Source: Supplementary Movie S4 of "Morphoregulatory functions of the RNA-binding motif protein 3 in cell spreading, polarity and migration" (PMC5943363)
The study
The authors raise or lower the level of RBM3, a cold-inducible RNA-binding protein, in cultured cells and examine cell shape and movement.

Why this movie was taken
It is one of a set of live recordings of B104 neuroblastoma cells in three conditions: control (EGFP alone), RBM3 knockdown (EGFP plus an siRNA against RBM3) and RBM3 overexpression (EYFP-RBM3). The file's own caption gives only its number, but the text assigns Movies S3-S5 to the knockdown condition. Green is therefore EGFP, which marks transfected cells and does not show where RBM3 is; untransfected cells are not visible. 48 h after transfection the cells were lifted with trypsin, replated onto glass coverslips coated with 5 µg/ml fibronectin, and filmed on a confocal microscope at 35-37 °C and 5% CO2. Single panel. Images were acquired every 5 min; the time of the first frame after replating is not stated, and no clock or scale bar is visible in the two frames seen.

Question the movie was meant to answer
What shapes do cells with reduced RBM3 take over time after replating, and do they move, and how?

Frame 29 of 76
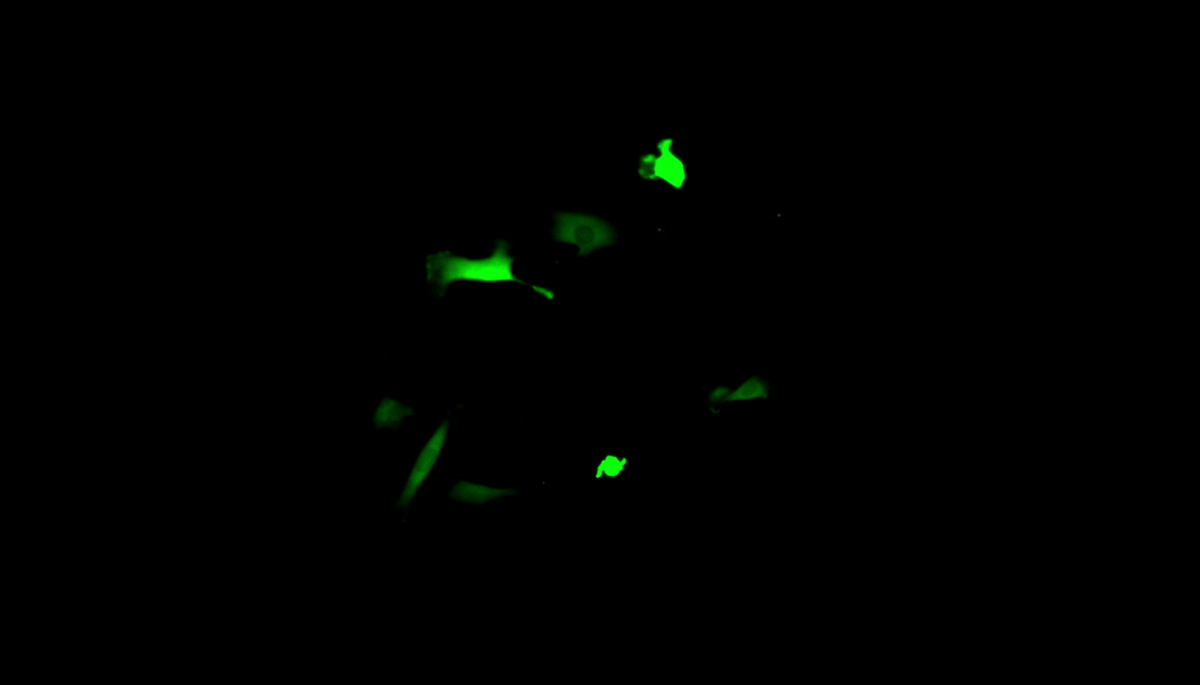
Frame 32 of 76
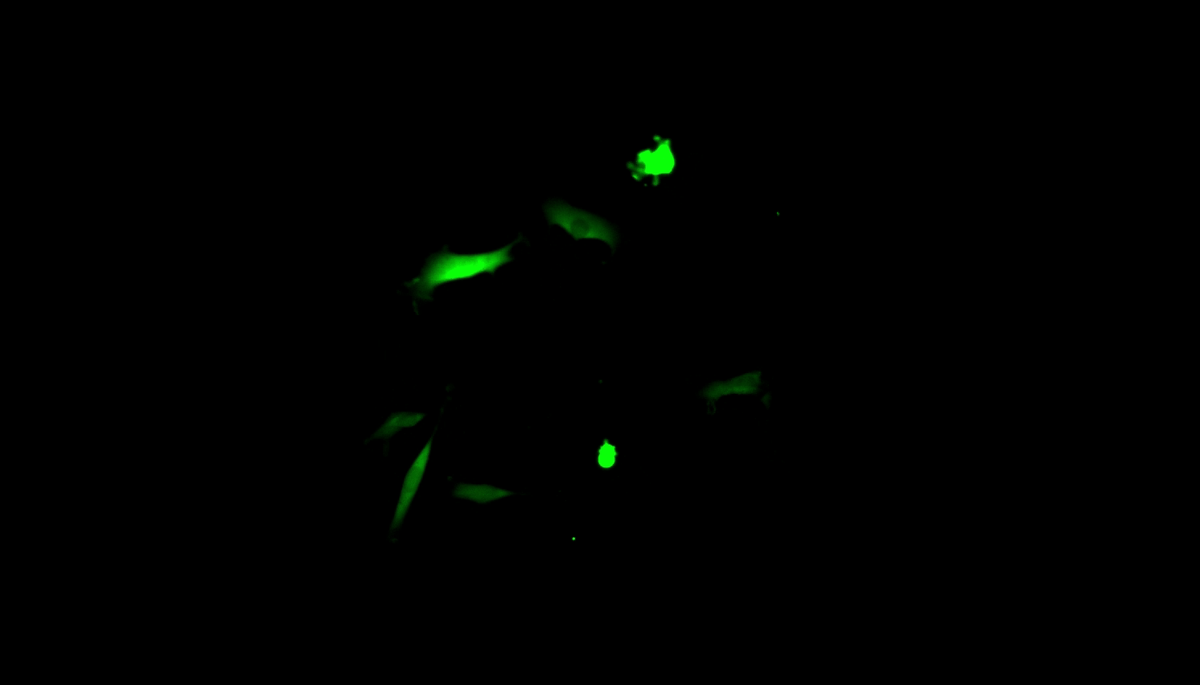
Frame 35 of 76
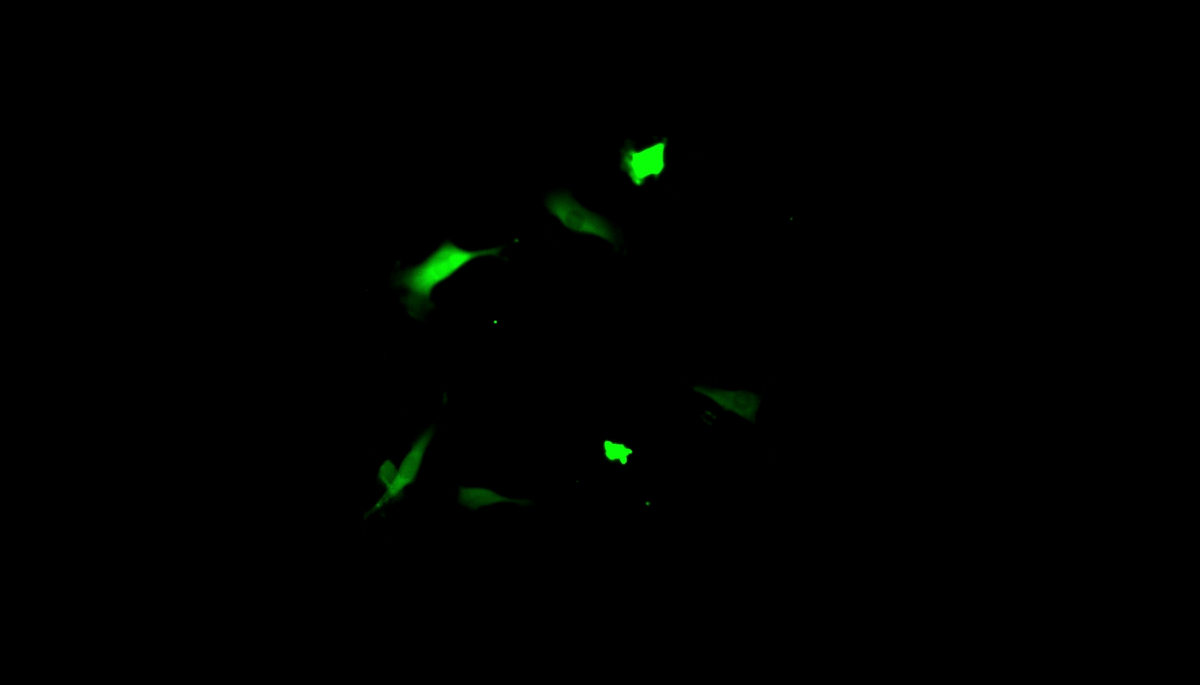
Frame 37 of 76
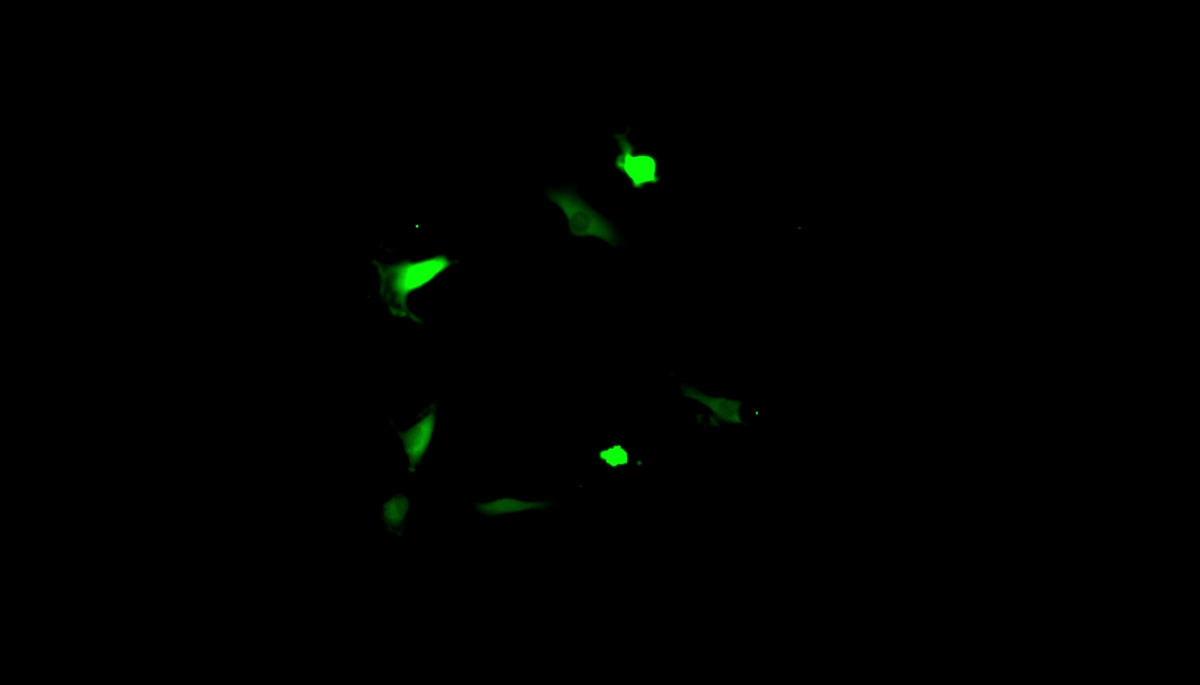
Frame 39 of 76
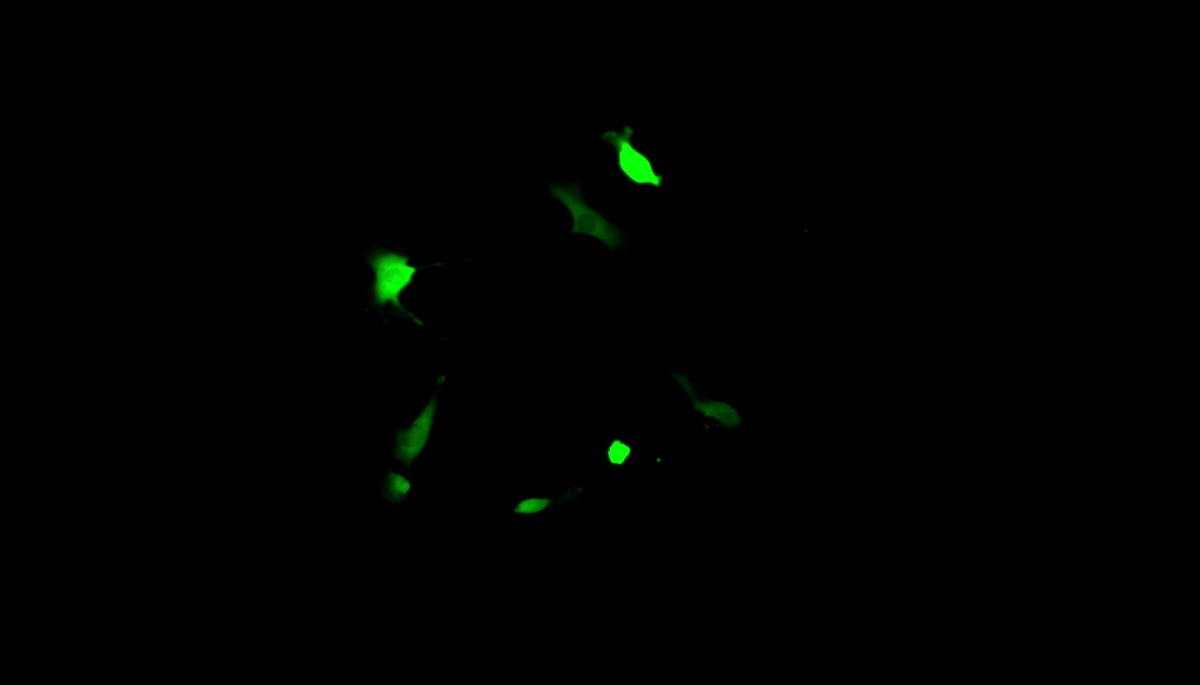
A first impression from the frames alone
A cell loops cytoplasm around a dark round spot, leaves it, returns, encloses it and carries it for about three hours. A side protrusion curves around a small dark spot and leaves a labelled ring when the cell withdraws (about frames 29-35). The cell re-engages it by frame 39, and from frame 41 a black, sharp-edged hole sits in the body and moves with it to the end. It sometimes opens at the margin (frames 54-56) and is ringed again later (frame 61). The hole is darker and sharper than the dim nuclei of other cells, and no separate nucleus can be picked out in this cell. Exploring, releasing and recapturing fits gripping or engulfing an unlabelled object such as a bead, debris or a dead cell. The repeated opening suggests an incomplete cup. A vacuole made inside the cell would not explain the ring outside the cell before enclosure. The object itself is never seen.

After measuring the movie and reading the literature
Cell wraps and carries a dark round spot
In one of three independent recordings, one crawling neuroblastoma cell wraps thin arms around a dark round spot, draws back, then surrounds it and carries it for about three hours, opening once at the edge; what the spot is was not recorded.

The sequence is seen in one cell, in one of three independent fields. The object inside it is not seen: the tests that would identify it (transmitted light, nuclear or membrane dye, z-stack) are absent from this movie.

The right-hand cell is an ordinary spreading cell until frame 27. At frame 28 a faint arc of EGFP appears beside its left process, and over frames 29-34 it becomes a U and then a small ring with a dark centre. The place was almost black at frame 26. At frames 35-36 the body has drawn away and pieces of ring remain outside it; a tether below the threshold is possible. During frames 28-39 the ring stays near one place while the body's centroid moves about 30 pixels towards it.

At frame 40 a black hole about 11 pixels wide lies in the body at that place. It can be followed to the end, 78 pixels net in 180 minutes, close to the cell's centre. In frames 54-60 it opens at the margin; by frames 60-62 it is ringed again. Two cautions apply. No separate ring is resolved at frame 38, so linking ring to hole is an inference from position, and the tracker was limited to 16 pixels per step.

The nucleus is an unlikely explanation. Nuclei here keep 0.54-0.93 of the surrounding signal, including this cell's own before contact; the hole mostly falls below 0.25, at most 0.44, is smaller and opens outward. Against this, no separate nucleus could be resolved after frame 43, and my test for one was uninformative. A vacuole made inside does not explain the earlier ring; a fixed obstacle does not explain the transport. An external unlabelled body, gripped, left, enclosed and carried, fits best (about 75%). That it was a dead cell or debris is only inferred, and closure is untested.

No repeat was found in control S2 or knockdown S5, but this is weak: the detector finds the known hole in 19 of 37 frames and not every hit was viewed. Movie S3 is the same field as S4. One event gives no ground for a link to RBM3.

The source passages searched do not mention it, and Fig 3e, which matches this field although captioned S5, crops the cell out. Engulfment by non-professional phagocytes is well known (PMC6695441). Only the filmed order of grip, withdrawal, enclosure and reopening is left as new, as a single case.

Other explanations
1. Hole is the nucleus (about 7%). For: round, central, and no second nucleus resolved after f43. The second-nucleus test came out empty but it also scored the known nucleus near 0, so it decides nothing. Against: core/rim 0.02-0.44 versus 0.65-0.93 for the same nucleus; smaller; opens outward at f54-60; nucleus and ring both visible at f35-36.
2. Vacuole made inside the cell, or an emptied pocket (about 8%). For: sharp dark round hole. Against: ring outside the cell before enclosure, opening at the margin.
3. Fixed obstacle, or a true hole through the cell (about 7%). For: ring nearly still at f28-39. Against a fixed obstacle: 78 px of travel with the cell. A travelling empty hole is not excluded without z.
4. Debris with its own fluorescence (about 3%). For: detached arcs at f35-36. Against: signal absent at f26 and follows contact.
5. Compression or display artefact (under 2%). Against: seen over 37 frames.
Within the favoured reading, a live unlabelled cell (entosis-like, about 10%) is possible; the hole is 10-12 px wide, while rounded labelled cells at f1 have areas of 337-825 px, i.e. diameters of about 21-32 px.

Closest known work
PMC6695441 (opened, passages) is the nearest: 21 of 21 normal tissue cell lines took up cells in culture. Same: engulfment by cells that are not professional phagocytes. Differs: normal lines, prey stained and added on purpose, counted when fully engulfed. Left as new here: only the filmed order grip, withdrawal, enclosure, carrying and one reopening, in one B104 cell.
PMC9632905 (abstract; keyword read found no match): live imaging of engulfment by senescent tumour cells. Not read in full, so release or recapture there is not excluded.
PMC10669708 (abstract only): a seemingly empty vacuole persists for hours after engulfment in senescent cancer cells.
PMC3312890 (abstract only): astrocytes collect and engulf whole dead cells in time-lapse.
Searches for B104 and RBM3 phagocytosis returned no such paper.

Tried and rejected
- Second-nucleus search after enclosure: failed its own positive control, not used.
- Neighbour-nucleus contrast at first used display-derived coordinates and missed the cell in early frames (0.00-0.02, then a crash); redone in a check.
- Automatic dark-blob counts (40 in S4, 46 in S2, 42 in S5): the viewed hits away from the known hole were gaps, folds or contacts, so counts are not reported as holes.
- A round bite in the middle cell's margin at about f48-54: never closes, not counted as a repeat.
- Whole-cell centroid includes the long process in some frames, so the hole-minus-centroid SD is approximate.
- Not done: a tracker without the 16 px limit, a low-threshold search for a tether at f35-36, and a scale-matched scan of S5.

